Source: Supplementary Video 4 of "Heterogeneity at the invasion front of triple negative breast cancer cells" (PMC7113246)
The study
The authors grow triple negative breast cancer cells (established lines and patient-derived xenografts) as a long tumour mass, called a tumoroid, inside a fluidic device. They compare how the different samples behave in culture, and compare gene expression between cells that leave the mass and cells that stay in it.

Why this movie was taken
It is part of the basic description of how each cell line grows in the device. This one shows the human line HCC1937, with no drug or genetic treatment. About 100,000 cells were injected into one channel moulded in a collagen gel, and the channel was sealed; growth medium was perfused through a separate, adjacent channel. Phase images, no fluorescent marker; a single panel, with the cell-filled channel running vertically and collagen gel around it. Nine frames, one per day on days 0-3 and 5-9 (no image on day 4), stacked into a time lapse. No scale bar or printed clock. Black wedges at the frame edges in some frames are probably from image alignment.

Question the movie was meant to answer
How do HCC1937 cells behave in the device over days of culture, and do any enter the surrounding collagen, and if so when, how and how far?

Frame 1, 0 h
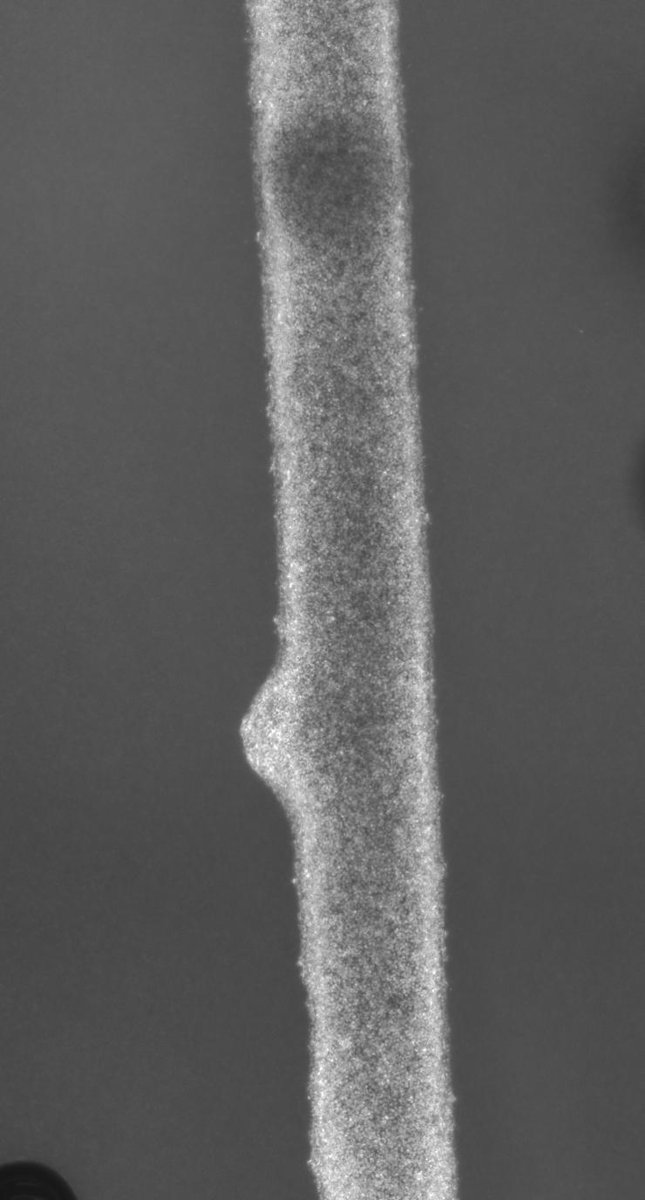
HCC1937 cells, a BRCA1-mutant, basal-like line from a primary ductal carcinoma, have just been packed into a collagen-walled channel that imposes the shape of a long tumour. The cells must now attach to each other and to the wall, and survive on nutrients and oxygen that diffuse through the gel from the perfused neighbouring channel. In other carcinomas, cells leave such a mass by pulling on fibrillar collagen through integrins and actomyosin, often clearing a path with membrane-bound proteases, either singly or as cohesive strands. The experiment asks whether these cells do so, and when, how and how far.

At present the cells are a freshly loaded suspension rather than an organised tissue. They fill the channel as a fine, even grain of refractile points, as expected of rounded cells that have not yet spread or compacted, and no folds or gaps show that they pull together as one body. The margin follows the wall closely, with only tiny bumps, and the visible collagen is essentially free of cells. The one rounded bulge is probably a defect in the moulded wall that filled during injection, since invasion could hardly have built it already; it is a baseline feature, not an outgrowth.

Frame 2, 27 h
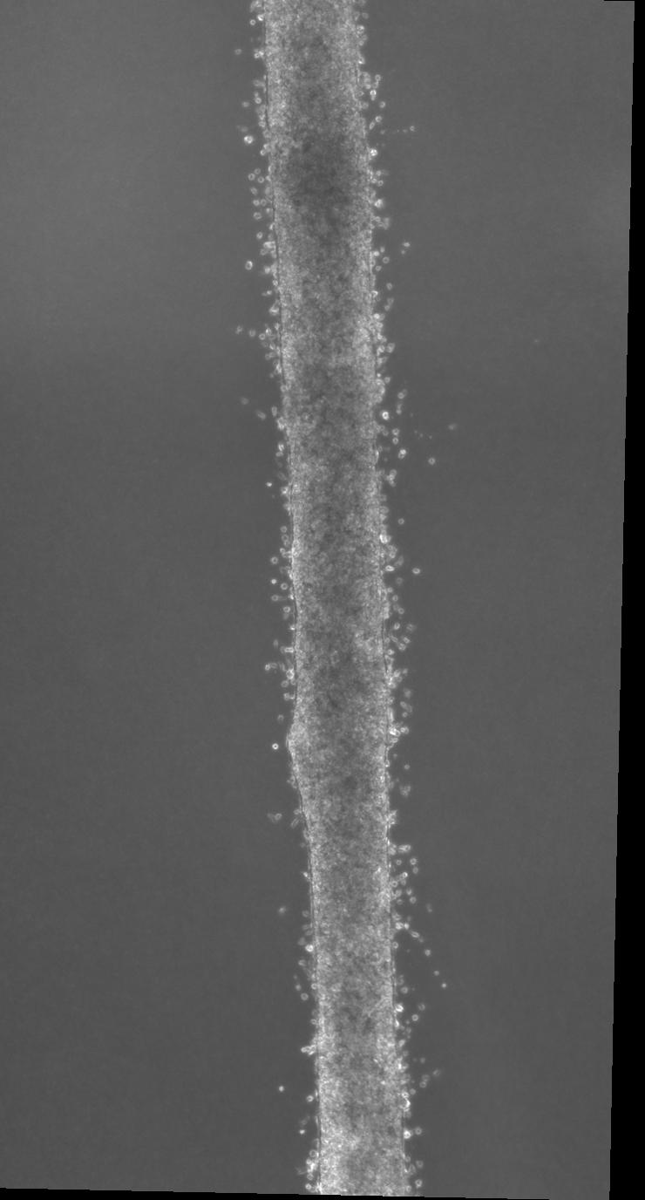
HCC1937 cells appear to have begun entering the collagen within the first day, mostly as individuals. Small, round or slightly elongated cells now line both flanks along the whole visible length. Most sit about two cell diameters from the mass, while the farthest are about half to two-thirds of its width away. A few form pairs or a loose outward file, perhaps sharing a track, but no broad cohesive strand appears. Their roundness hints at low-adhesion, squeezing movement, though still images cannot establish this.

Meanwhile the mass has narrowed by nearly 40% and its edge has sharpened. Cell-cell adhesion and contraction probably compacted it. In the same study, a channel loaded with BT549, which stays patchy rather than forming one mass, hardly narrows in a day, so elastic recoil of the gel is a weaker explanation, though loading pressure may have differed. Most outlying cells still lie within the channel's former outline, so retraction could have left many behind. The minority beyond it favour true entry, as does the SUM149 mass, which narrows on day 1 with almost no such fringe. The bulge has almost flattened, probably drawn in with the wall; BT549's bulges persist where the channel keeps its width.

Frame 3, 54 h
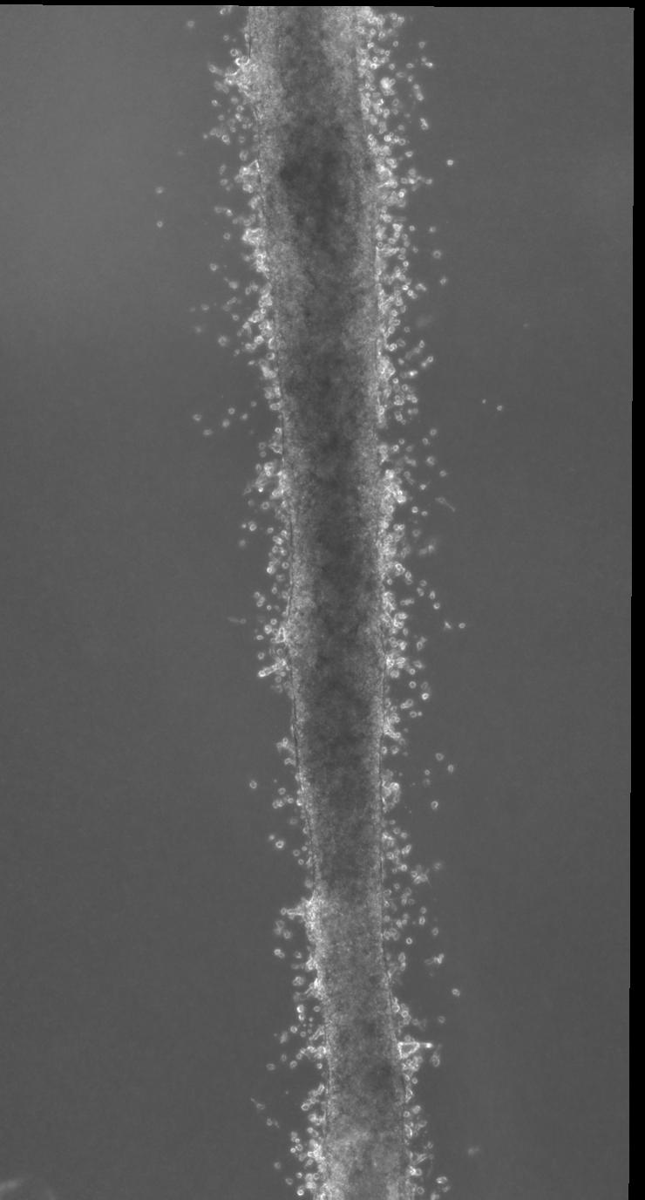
HCC1937 cells keep entering the collagen, so the single file along each flank has become a crowded fringe several cells deep. The leading cells now lie about one mass width out, and most others only a few cell diameters farther than at 27 h, a slow net advance. The mass has not narrowed further, so retraction cannot explain the new fringe, which strengthens the case for true invasion. The cells visible outside roughly double in number along both flanks, so continued exit probably contributes much of the increase. Division among escaped cells may add to it: in prostate tumoroids in a similar device, Ki-67 was concentrated at the interface and in invading cells (PMC5589910).

Most invaders remain separate and rounded, but a few pointed multicellular projections now leave the edge, one on the lower right flank tapering to a thin tip. These suggest that some cells grip and pull collagen, so low-adhesion squeezing is probably not the only mode.

The core has darkened along much of its length, consistent with denser packing or thickening; phase contrast cannot exclude cell death there.

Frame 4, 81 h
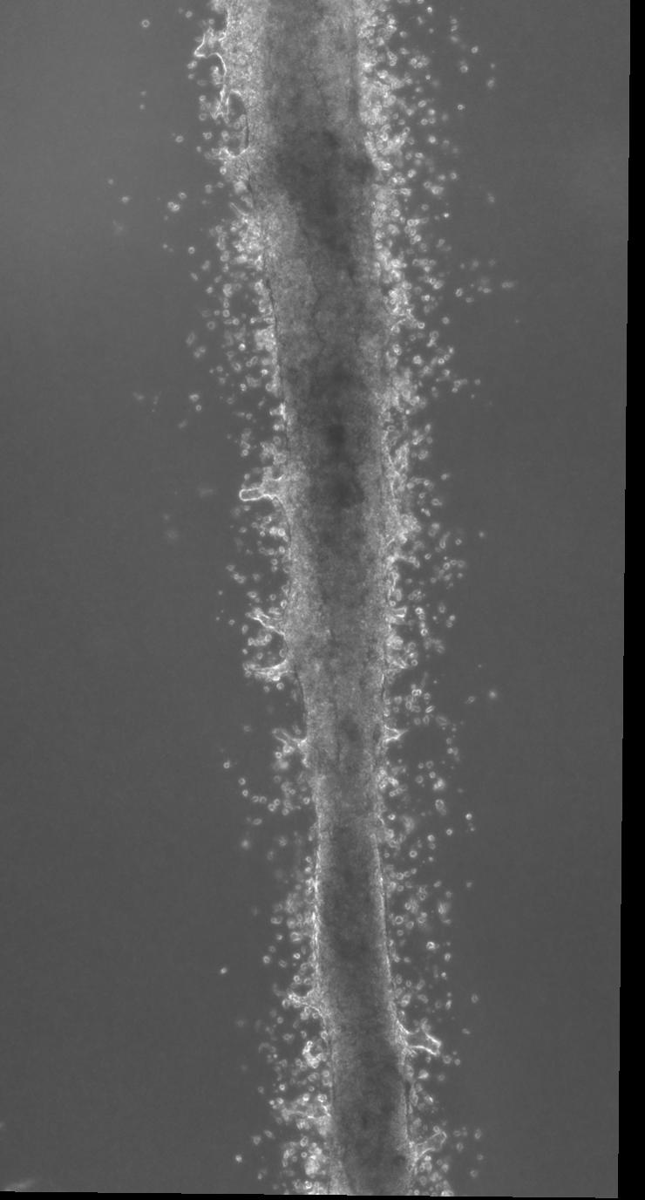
HCC1937 cells are still moving deeper into the collagen, by a few cell diameters in a day. Many more now lie outside the mass. The typical escaped cell sits about a third to a half of a mass width out, the outer part of the fringe reaches most of a width, and the few leading cells lie about one and a quarter widths away, up from about one at 54 h. Singles remain mostly round and separate, and some lie out of focus, so they are dispersing in depth too.

The clearer change is collective. More, thicker multicellular projections now join the mass to the gel, some blunt, others pointed or branched, none reaching as far as the leading singles. The pointed projection on the lower right flank has grown a forked end at the same site. Cells here probably keep their adhesions while gripping, and perhaps proteolytically widening, collagen tracks. Some projections may instead be fringe cells that joined together; daily images cannot separate these.

The lower mass has narrowed slightly and darkened, which fits packing, but part of the middle has lightened. Core darkening is therefore not steadily progressive, which gives no support to spreading death.

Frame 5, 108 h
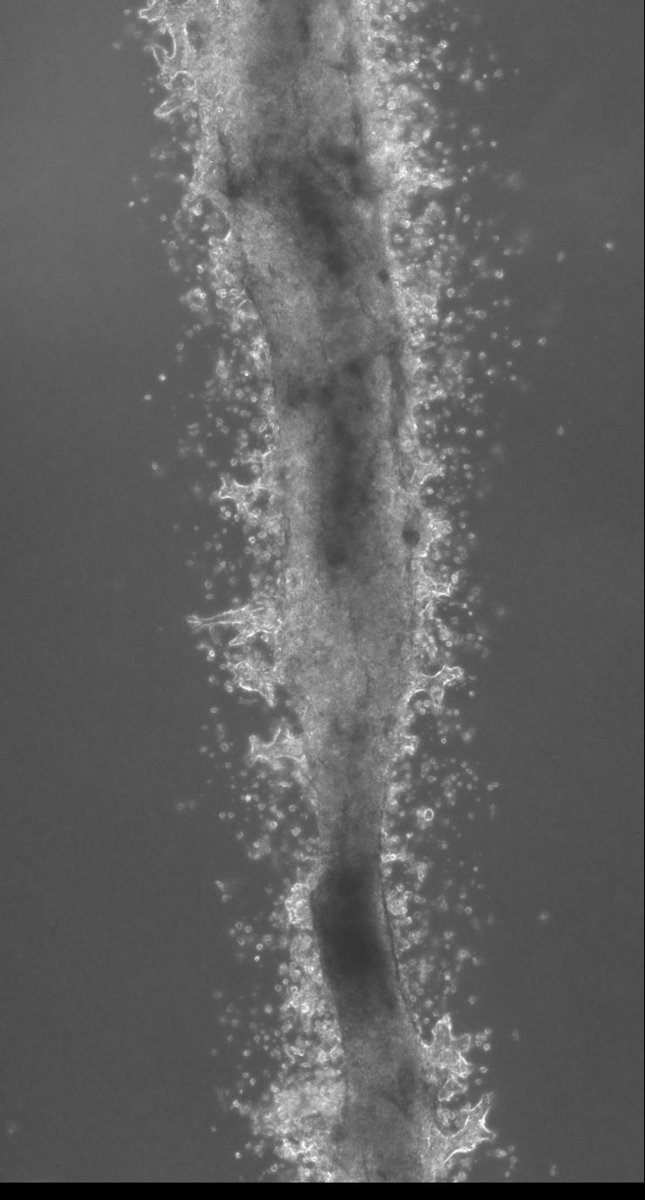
HCC1937 invasion is becoming more collective. No day-4 image exists, so this interval spans two days. On the lower right flank, the forked projection seen at 81 h has become a multi-lobed sheet, and a neighbouring projection below it has become a broad, pointed one, with a gap of loose cells still between them. On the mid-left flank, a slender strand with a forked tip now reaches about two-thirds of the local mass width. Cells there probably pull on collagen while keeping their junctions, fed by further exit, division or capture of neighbouring singles. Beside the lower left edge, once-separate cells now form crowded clumps, consistent with division or aggregation.

Round singles still lead: most of the fringe has moved out modestly, while a few scouts lie about one and a half to two local mass widths away.

The mass has widened, by about a fifth in its upper part and by nearly half through its middle, reversing the earlier narrowing. Proliferation, wall softening or tissue shifting along the channel could explain this. Dark seams and a sharply bounded dark block suggest a cohesive tissue folding or packing unevenly; local death remains possible but is not shown.

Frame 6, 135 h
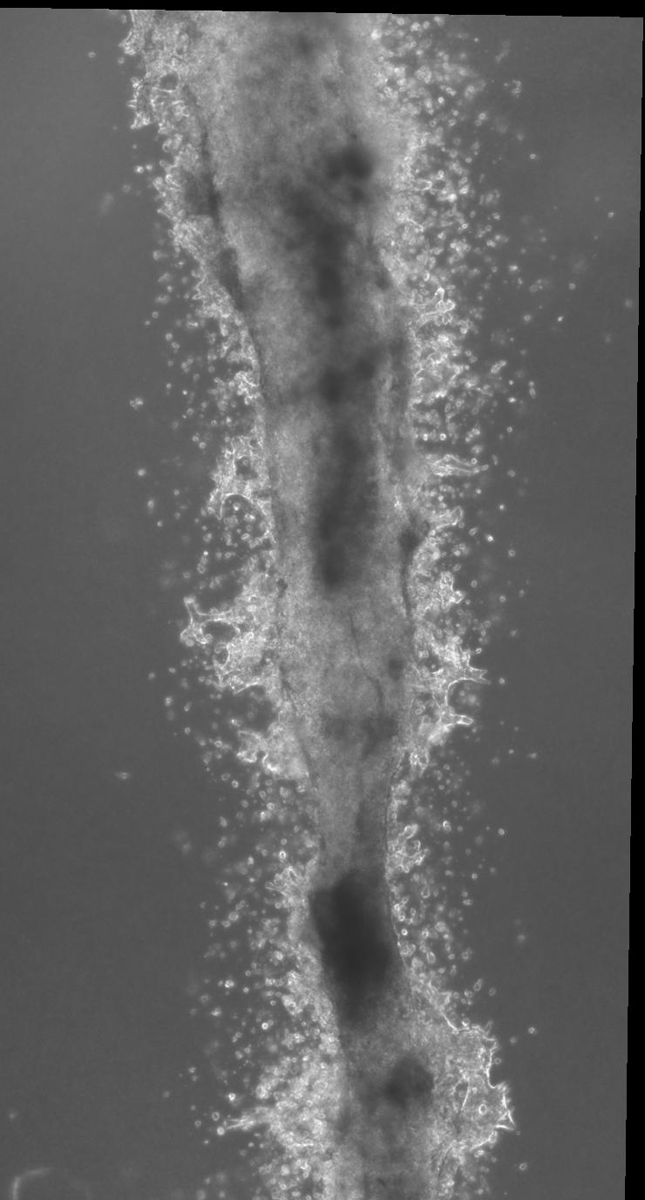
HCC1937 cells are now thickening their collective front more than lengthening it. On the lower right flank, the lobed sheet and its pointed neighbour have merged into a broad bulge whose interior looks continuous with the mass, where a dark wall line ran at 108 h. The wall may have been opened there by proteolysis and pulling, or the bulge may simply overlap it in depth. A smooth, concave edge to the bulge suggests a contractile margin under tension.

On the mid-left flank, neighbouring projections have joined into a lacy network around open gaps, while its outer tips have hardly advanced. Cells are therefore filling in behind the tips, through division, further exit or capture of singles.

Round singles still lead and are spreading farther. More than twice as many now lie far from the mass as at 108 h; beside the lower left flank the farthest have gained three or four cell diameters, and on the upper right many have followed the earlier scouts without going much beyond them.

The upper mass has widened again, by about a sixth. Its dark regions largely persist in place and the lower block has deepened, with another patch below it; this fits local thickening, though cell death remains possible.

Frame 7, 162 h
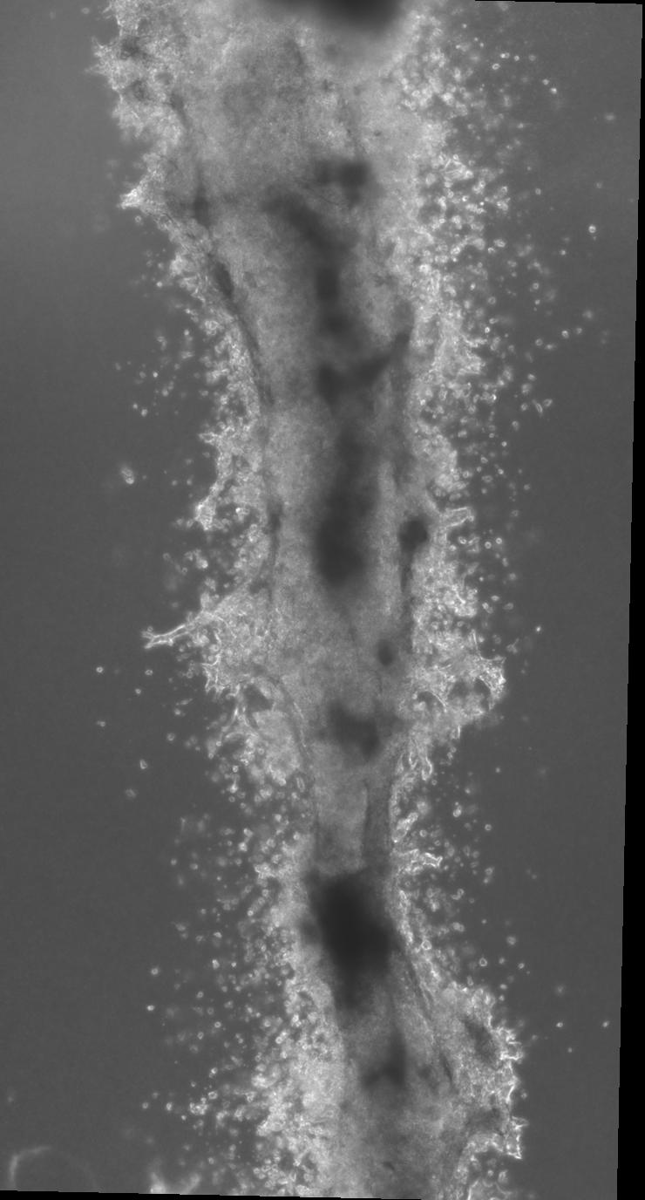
HCC1937 cells are consolidating part of their invasion into cohesive tissue while singles keep spreading. On the mid-left flank, the lacy network has filled into a nearly solid sheet. One slender, forked strand, at the site of the forked strand seen at 108 h, now extends from it to about one local mass width. Cells at its tip are probably pulling on and opening collagen while followers stay attached. Projections on both middle flanks have also merged into broader, more continuous bands, presumably through division, further exit and capture of nearby singles.

Round singles remain the farthest cells. Beside the lower left flank their reach has grown by about six cell diameters, to more than two local mass widths; on the upper right it is unchanged, though cells there are near the edge of the view. Farther down on the lower left, a lobed, out-of-focus patch appears well away from the mass. It may be a cohesive outgrowth at another depth, but its origin is outside the view.

Dark seams again separate part of the lower right bulge from the mass, which favours tissue overlapping the wall over a lasting opening.

The central dark regions largely persist, while patches near the right wall are rounder and darker and a dense block has appeared at the upper end. Local thickening or trapped dead cells could explain these.

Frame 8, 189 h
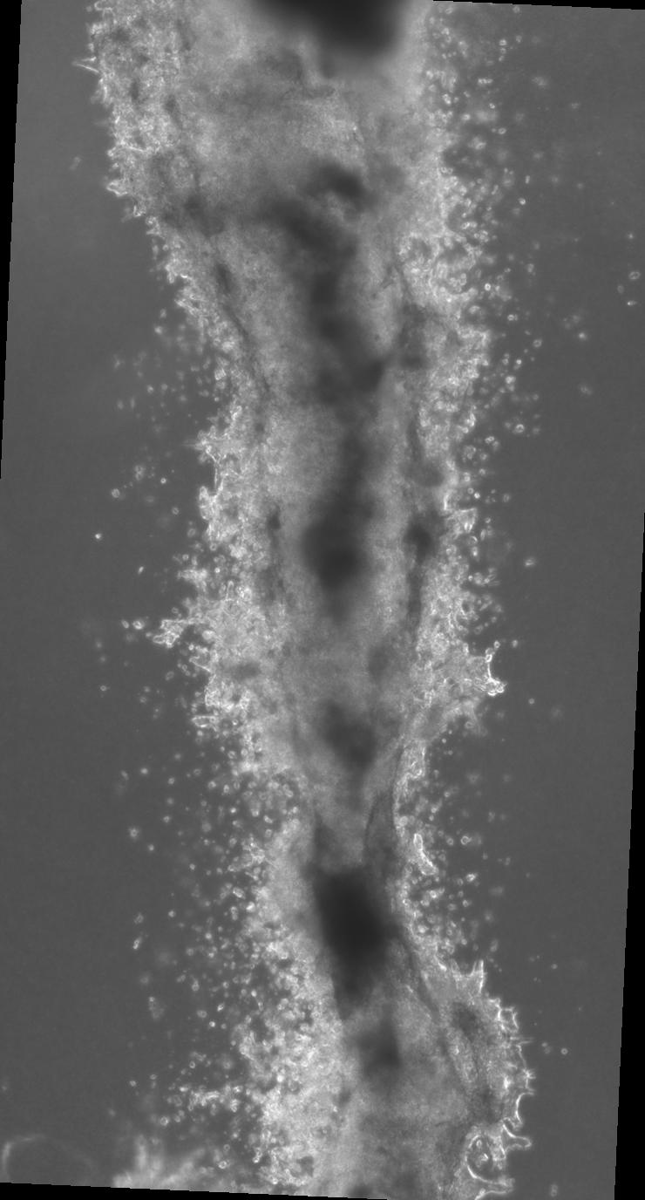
HCC1937 cells continue to invade mainly by filling in a cohesive rim. Along the right middle flank, the crowded fringe of singles and stubby projections has become a denser, scalloped band with fewer separate cells just beyond it. Capture of these singles, division and further exit could all contribute, though some singles may have died or left focus. The gaps in the mid-left sheet have largely closed too.

The forked strand there has thickened into a ragged clump whose tip has hardly moved, with loose cells beyond it. More cells may have joined behind the tip, and some may have detached from it. The lower right bulge carries more short, pointed and hooked protrusions, probably cells gripping collagen at its edge.

Singles beside the lower left flank have gained another two cell diameters or so. On the upper right a few lie no farther than the earlier maximum, but they are at the edge of the view, where any farther cells would be missed. The out-of-focus, lobed patch beyond the lower left flank has enlarged, which fits a growing cohesive outgrowth at another depth.

More dark patches have appeared along the right wall, while the central ones persist; thickening or dead cells remain possible.

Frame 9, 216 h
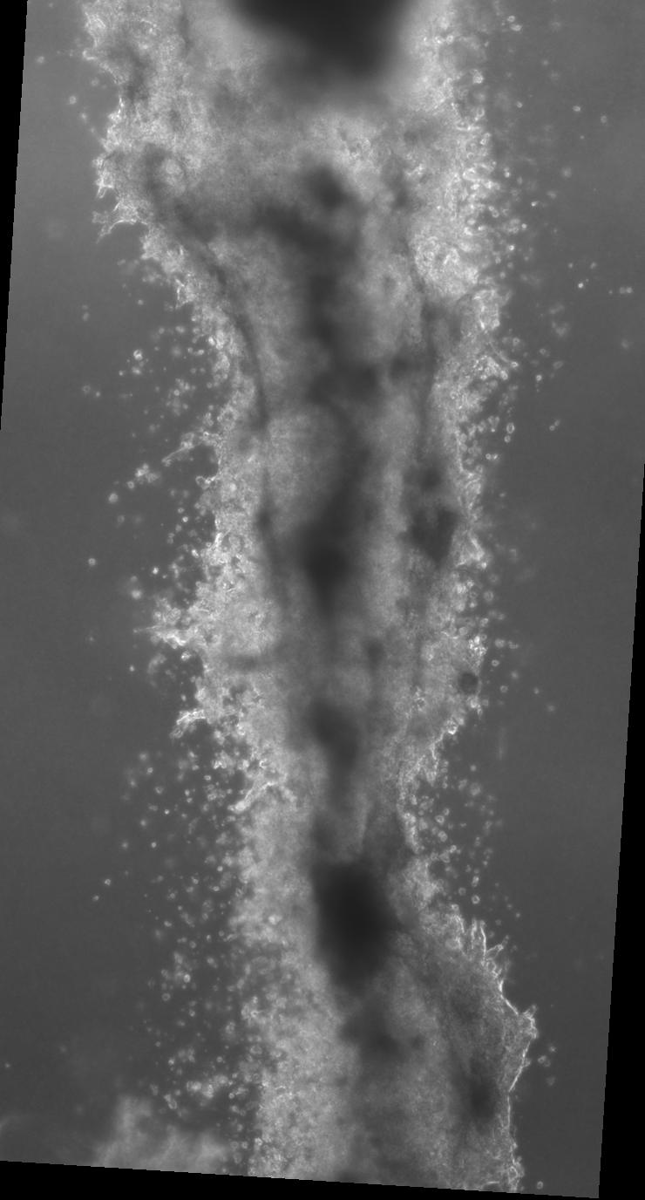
HCC1937 cells now reshape their collective front more than they advance it. On the lower right bulge, many of the hooked protrusions seen at 189 h have given way to long straight or gently concave edges strung between a few pointed corners, which suggests a contractile margin pulling on collagen at discrete anchors. Fine spikes persist on its upper shoulder, where tissue has also filled in toward the mass. The seam there has faded, but its visibility has varied before, so this does not prove a wall breach.

Elsewhere the rim stays dense. The prominent projection on the right middle flank, which had stood at that site since about 108 h, is gone, retracted or absorbed, whereas the mid-left one persists with a fine spike at its tip. Projections can therefore last for days yet still be lost. The dark block at the upper end has enlarged; thickening or trapped dead cells could explain it.

Round singles still lead and have gained at most two or three cell diameters, so their spread is slowing. The out-of-focus patch beyond the lower left flank has enlarged again toward the mass. Over nine days, HCC1937 therefore enters collagen early as singles that keep spreading for about a week, followed by a slower cohesive rim; no strand outruns the singles.

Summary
The labels assume even spacing; the images are from days 0-3 and 5-9, so 27, 54 and 81 h are days 1-3, and 108, 135, 162, 189 and 216 h are days 5-9.

HCC1937 cells start as a loosely packed suspension in a collagen-walled channel (day 0). By day 1 the mass has narrowed by nearly 40%, probably through cell adhesion and contraction, and mostly round single cells line both flanks. By day 2 these form a fringe several cells deep around a mass that narrows no further, and a few pointed multicellular projections appear, so invasion is no longer purely individual. Between days 3 and 5 the projections thicken into branched or lobed sheets and the mass widens again; its upper part keeps widening to day 9. From day 5 to day 8 singles keep spreading, most clearly on the left flank, while cells fill in behind them and turn much of the fringe into a cohesive rim. Division, further exit and capture of singles probably all contribute. Some projection sites last for days: the lower right bulge traces back to a projection already present on day 2. Adhesion, actomyosin pulling and proteolysis are plausible drivers, but none is measured here.

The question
Yes, HCC1937 cells enter the collagen. Singles are outside by day 1, although most still lie within the channel's former outline and retraction could have stranded many; the deeper fringe on day 2 makes entry clear. They leave first as round singles, then also as short cohesive projections that broaden into sheets (days 3-9). The farthest singles lie about one mass width out on day 2 and one and a half to two local widths on day 5; beside the narrow lower mass they reach roughly two and a half by day 8, with little further gain. The collective front stays closer in the focal plane; an out-of-focus patch far beyond the lower left flank from day 7 may be a cohesive outgrowth of unseen origin. The movie answers whether, roughly when, and the overall form clearly. It answers how far only in relative terms, without a scale bar, and upper right cells may have left the view. It does not show the mechanism, because daily unlabelled images cannot track cells, and day 4 is missing.

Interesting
1. Singles keep advancing on the left flank until about day 7 or 8, while those on the right middle flank stop gaining distance by about day 7 as the rim behind them densifies. They may stall, die, be captured, or respond to flow: in prostate tumoroids in a similar device, flow, pressure and collagen density changed invasion distance (PMC5589910). The difference is fairly certain; its cause is not, and which side faces the perfused channel is not given. Hourly imaging of sparsely labelled cells with a death dye, with and without flow, would test this.

2. By day 9 the lower right bulge has straight or concave edges between pointed corners, whereas the lower left flank keeps many scattered singles. Local collagen structure, tension or nutrient supply might select cohesive or individual invasion. The contrast is clear, the explanation a guess. Collagen reflection imaging, E-cadherin and phospho-myosin staining, and myosin or MMP inhibitors would test it.

3. Dark regions in the core largely persist from day 5, and the lower block sits just below a narrow part of the mass. The upper one overlies a dark patch already visible on day 0, so darkness alone does not mean death. They could be thickened, folded tissue or trapped dead cells; in a similar device, PC3 but not DU145 tumoroids held interior debris (PMC5589910). Their persistence is clear; their nature is uncertain. Optical sections with propidium iodide, cleaved caspase-3 and hypoxia markers would decide.

